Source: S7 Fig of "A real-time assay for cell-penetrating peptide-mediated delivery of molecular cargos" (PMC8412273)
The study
The authors culture baby hamster kidney (BHK) cells in a flow channel on a 37°C confocal stage, pump in fluorescently labelled protein and image continuously. They test an adaptor, TAT-NMR-CaM (a cell-penetrating peptide fused to naked mole rat calmodulin), which binds cargo carrying a calmodulin binding site, here CBS-MBP (maltose binding protein).

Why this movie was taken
It is a control in which labelled CBS-MBP is supplied without the adaptor (400 nM in the matching figure). Blue is taken to be nuclei stained with NucBlue and red the labelled CBS-MBP; the paper's figure of this assay shows them as white and yellow. Single field, 40X objective, focal plane set at mid-cell depth. In the protocol, protein flows for about one minute, stays on the cells for 40 min, then is washed out for 10–15 min with imaging continuing. The control comes in two parts; this is probably part 2, but which steps it covers is unsure. Frame interval not given; no clock or scale bar visible.

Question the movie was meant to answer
Where is labelled cargo signal seen over time when no adaptor is supplied, and does it change?

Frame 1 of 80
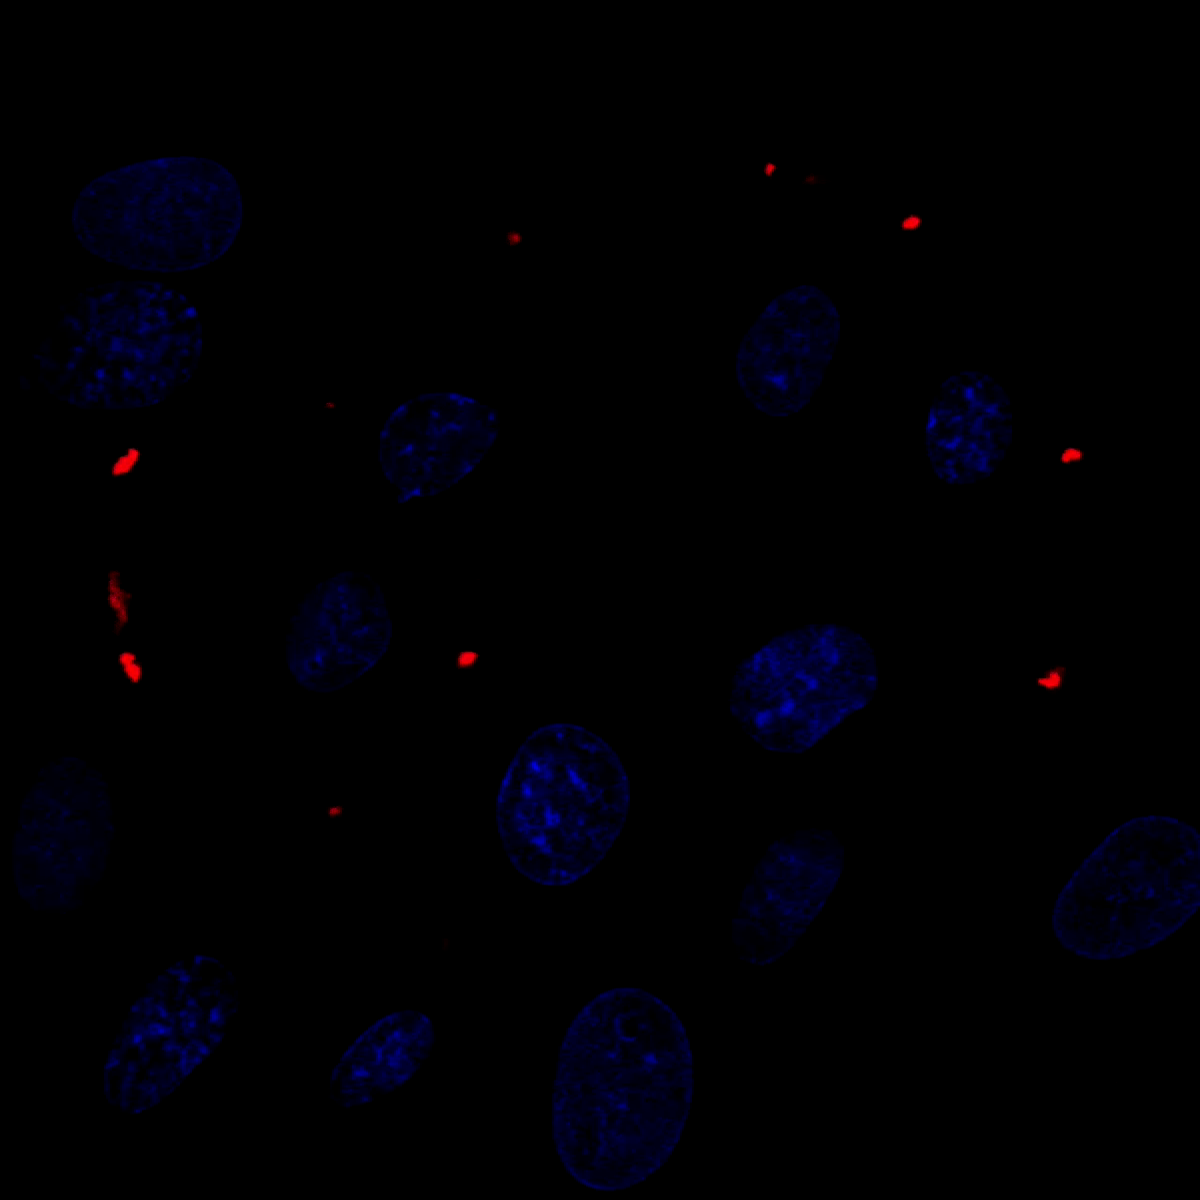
These are adherent BHK fibroblasts, and the experiment asks whether a folded protein can get into them unaided. The plasma membrane normally excludes a large hydrophilic protein such as CBS-MBP, leaving slow fluid-phase endocytosis as its main way in. In the full system, the adaptor's cationic TAT segment associates with the cell surface and promotes uptake, while its calmodulin holds the cargo's binding site in a calcium-dependent way, so that cargo can be released when calcium falls in the endosome (PMC9720253). Here the adaptor is missing, so any cell-associated cargo must come from non-specific sticking or ordinary endocytosis.

The cells look to be in interphase: NucBlue marks about fourteen smooth, oval nuclei with brighter foci of compact chromatin and no mitotic figures. Their brightness varies, probably because the mid-cell plane cuts each nucleus at a different height, as well as through differences in dye uptake. CBS-MBP already appears as about a dozen compact or irregular clumps, all outside the nuclei, with no detectable diffuse signal in nuclei or surrounding areas. The clumps could be aggregates stuck to membrane or glass, or cargo in endosomes; without a membrane marker this frame cannot distinguish them. The dark surroundings need not mean that free cargo is absent: part 1 of this control ends on the same cells, with faint diffuse CBS-MBP in the medium and less over the cells, so here it may simply fall below the display threshold.

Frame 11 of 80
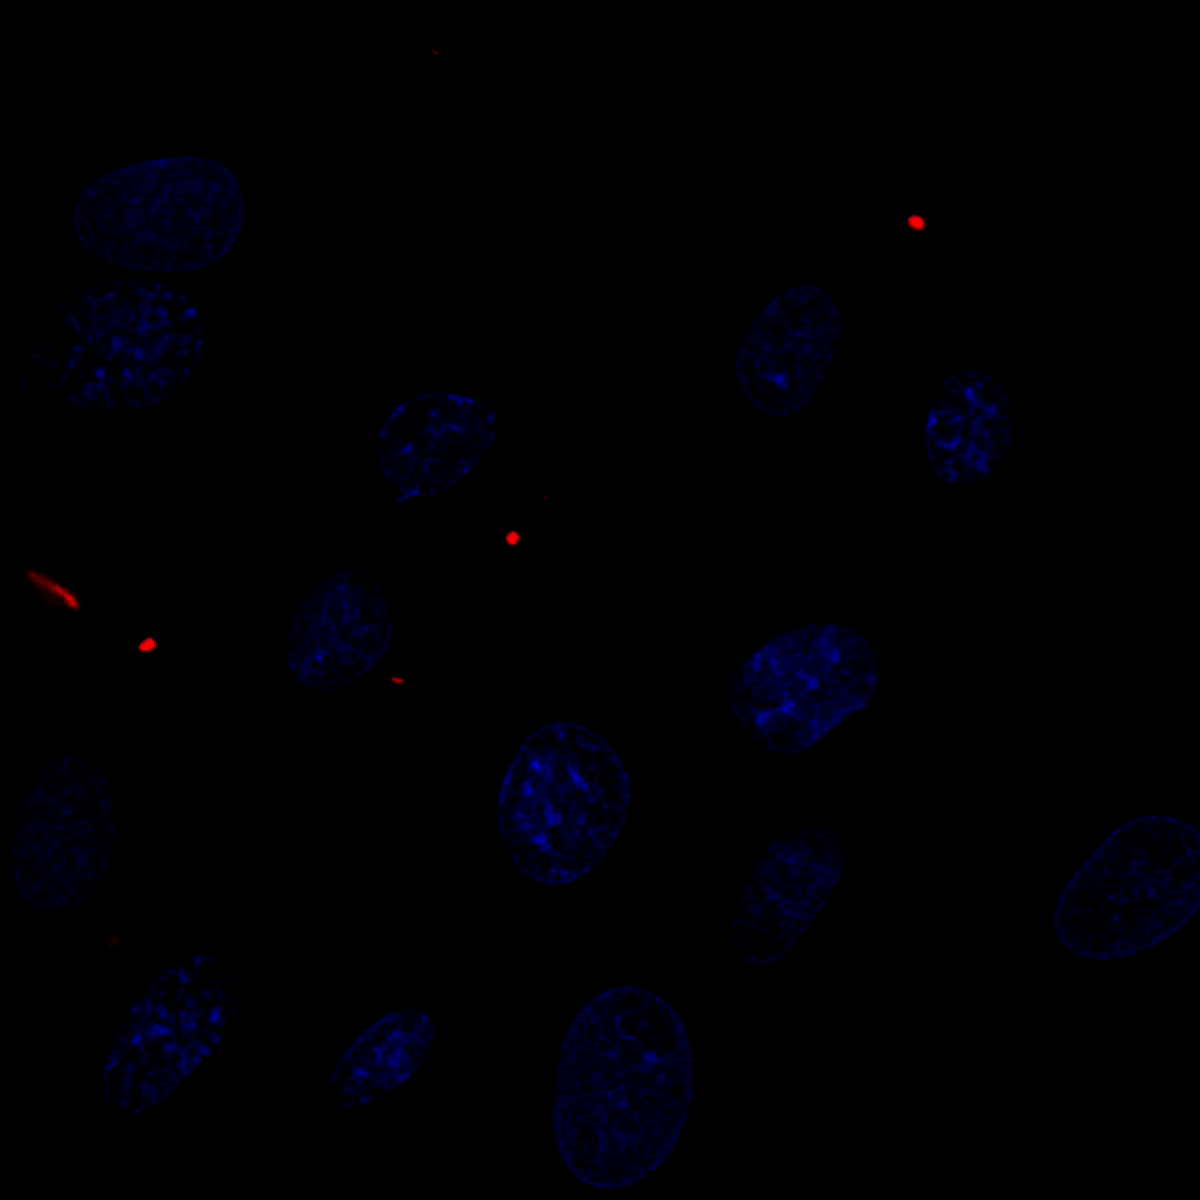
Most of the CBS-MBP clumps are probably aggregates suspended in the medium, carried through the focal plane by residual flow or convection. Nearly all of them turn up in new places from one image to the next, and some smear into streaks because they move while being scanned. Endosomes would be expected to stay with their cell and make much smaller displacements, so this counts against my earlier suggestion that the clumps as a group could be endosomal or stuck. The exception is one particle above the nuclei at the upper right, which holds its place throughout. It is probably attached to a cell or the glass, though an internalised particle cannot be excluded.

The cells themselves show no detectable response. Their nuclei keep their positions and chromatin patterns, and no diffuse CBS-MBP builds up in or around them. Fewer clumps are present now, but their number rises and falls throughout, so this is not evidence of clearance. So far, cargo without adaptor passes by the cells without visibly accumulating.

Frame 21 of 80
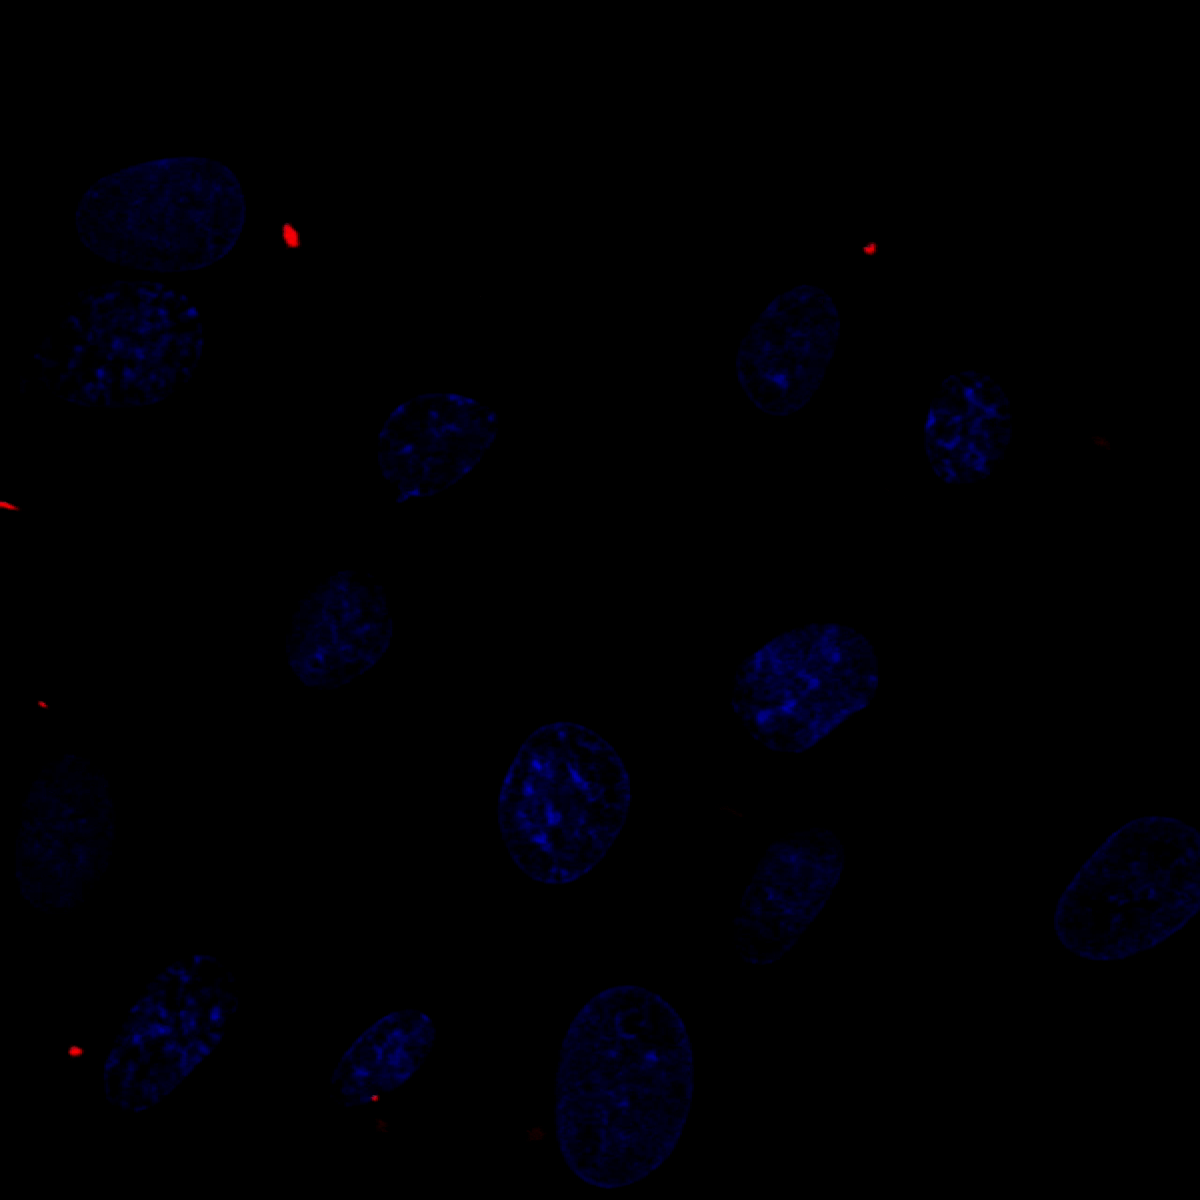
The cells still neither hold nor accumulate CBS-MBP, and the suspended-aggregate reading gets stronger. Several clumps smeared into streaks with a similar slant midway through the interval, as expected if medium carried them along a shared direction; compact clumps in the same and neighbouring images suggest drift is uneven in time or varies with height above the cells. One irregular cluster spanned a sizeable fraction of a nucleus's width, too large for a typical endosome, and was gone by the current frame.

The upper-right particle I called probably attached has left its place, and the nearby one now is elsewhere, so any attachment was weak or it had only lingered there.

Two streaked clumps briefly overlapped nuclei, one on the upper nucleus of the right-hand group and one on the left-edge nucleus, probably passing above or below the focal plane, since no nuclear signal remained. A small spot now lies at the edge of the small nucleus near the bottom, but one sighting cannot show binding or uptake. Nuclear outlines and chromatin foci are unchanged, so the cells show no visible damage.

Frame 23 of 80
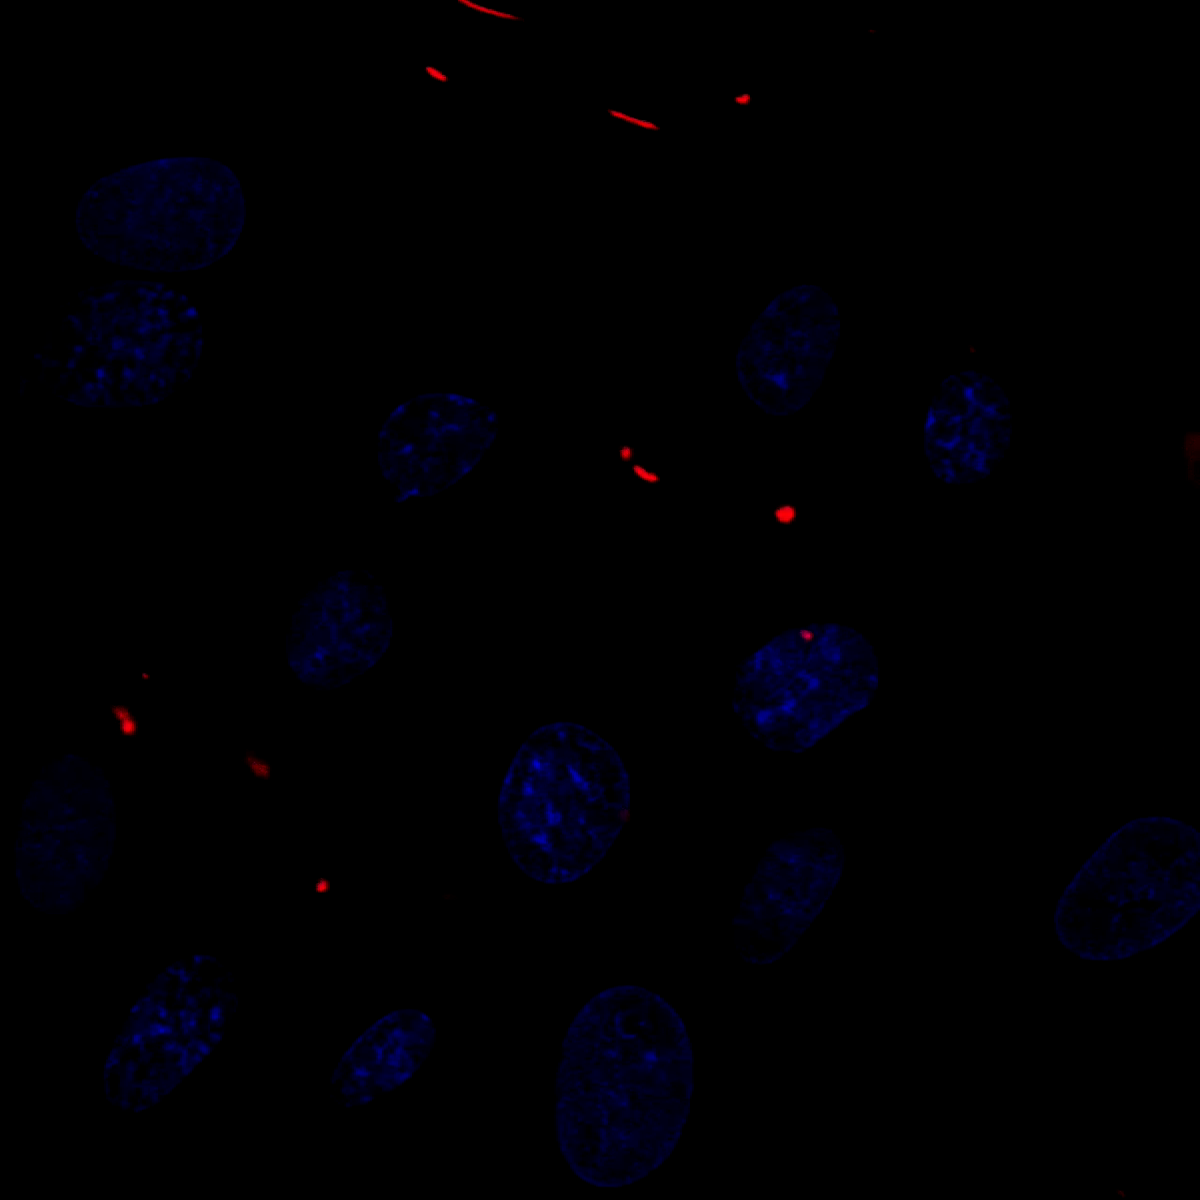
The BHK cells still show no retained CBS-MBP: the whole set of clumps has been replaced by about a dozen in new places, while every nucleus keeps its position and chromatin pattern. The spot at the edge of the small lower nucleus is gone, so it was probably drifting past or only loosely attached, rather than being taken up.

Medium carrying aggregates past the cells remains the best explanation. Two clumps in the nucleus-free area at the top are drawn into long streaks with the slant seen earlier, while most others stay compact, consistent with uneven drift. The clumps were motionless before this abrupt replacement, but even the faintest were unchanged, so that pause is more likely a repeated image than attachment.

One small clump now overlaps the upper part of the right-central nucleus, and a fainter one touches the edge of the large central nucleus. Neither is evidence of nuclear entry: such clumps are far too large for nuclear pores, and both probably lie above the nucleus, out of focus.

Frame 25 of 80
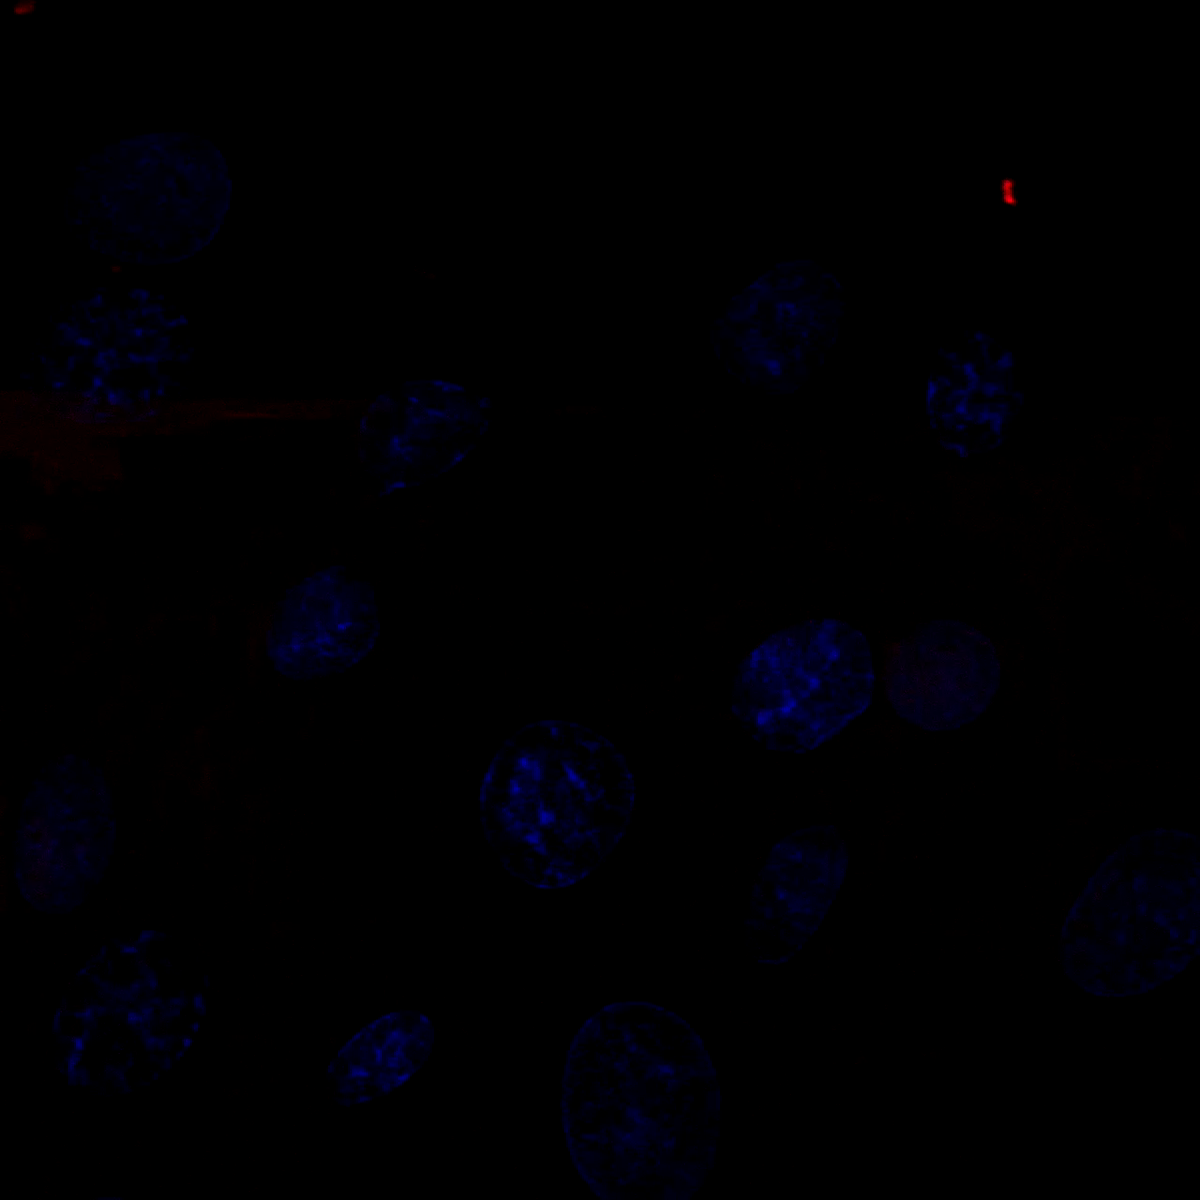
The medium over the BHK cells has been nearly cleared of CBS-MBP aggregates, and the change seems to be caught while the image was being scanned. The few clumps left all lie in the upper third of the field; below a level boundary running across the field there are none, and a faint CBS-MBP-channel haze appears instead. That fits fluid being exchanged, or another abrupt experimental step, partway through the scan. The movie with adaptor has a similar mid-scan step, so it probably belongs to the procedure. The haze is strongest beside the upper-left nuclei, where it tapers into a thin strip along the boundary; that shape is therefore set by the scan and should not be read as a stretched cell holding cargo.

A time gap probably separates these frames. Several nuclei have moved by a fraction of their width in different directions, while the small lower and right-central ones barely moved, so whole-field drift cannot explain it. Cell crawling can, with flow or a focus change perhaps contributing to the altered chromatin patterns, most obvious at lower left.

A smooth, round body carrying weak NucBlue and a trace of CBS-MBP signal now sits beside the right-central nucleus, where no nucleus lay before. It is possibly a dying, leaky cell that drifted in. Neither signal yet shows delivery into healthy cells.

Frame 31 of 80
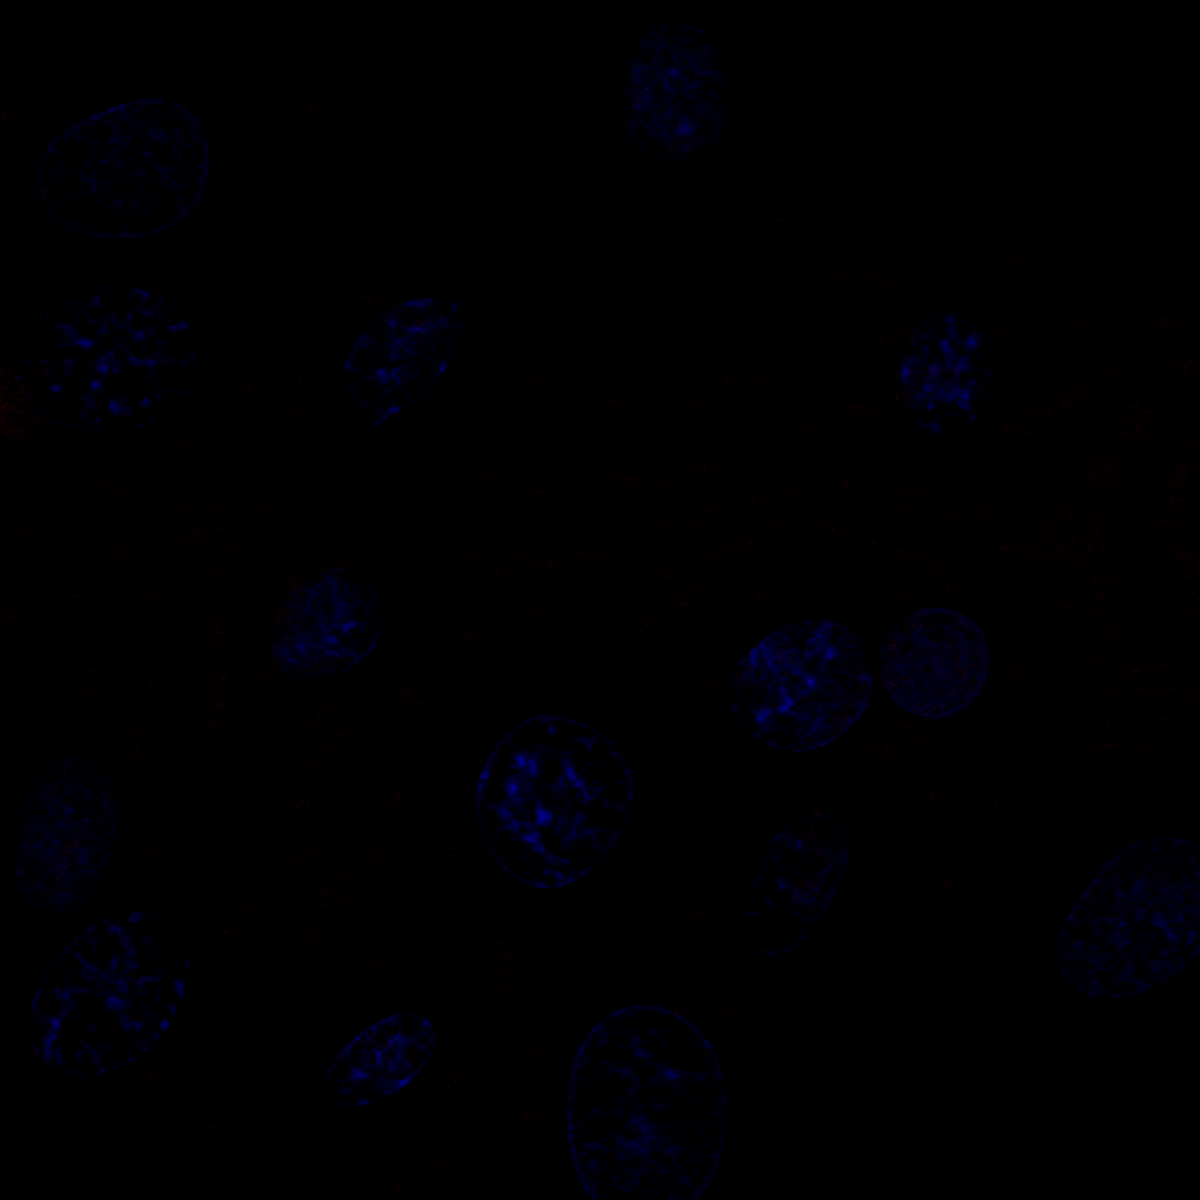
The BHK cells keep their nuclear structure and become strikingly motile while the remaining CBS-MBP leaves the field. One cell moves well away from its neighbours, its nucleus travelling about two and a half nuclear widths with progressively larger displacements. The cell to its left advances mostly early, then slows, and the large central nucleus barely moves. Such differences rule out stage drift, and the fast nucleus travels steeply across the line along which the aggregates streaked earlier, so simple dragging by flow is unlikely; actomyosin-driven crawling is the likely cause. In all of part 1 the same nucleus shifted by less than half its width, so either the cell has sped up greatly or images are now taken much further apart. Without a clock these cannot be told apart.

The last bright aggregates disappear, and the diffuse signal beside the upper-left nuclei shrinks to a trace at the field's edge, as expected for label in passing medium. A very faint field-wide haze shows in the current frame, near the display limit, so dilute label or background light may remain. No CBS-MBP builds up in the nuclei.

The round body I called possibly dying has stayed and now shows a sharp rim and fine NucBlue texture. An ordinary nucleus coming into focus is possible, but it lacks its neighbours' bright chromatin foci, so its identity is open.

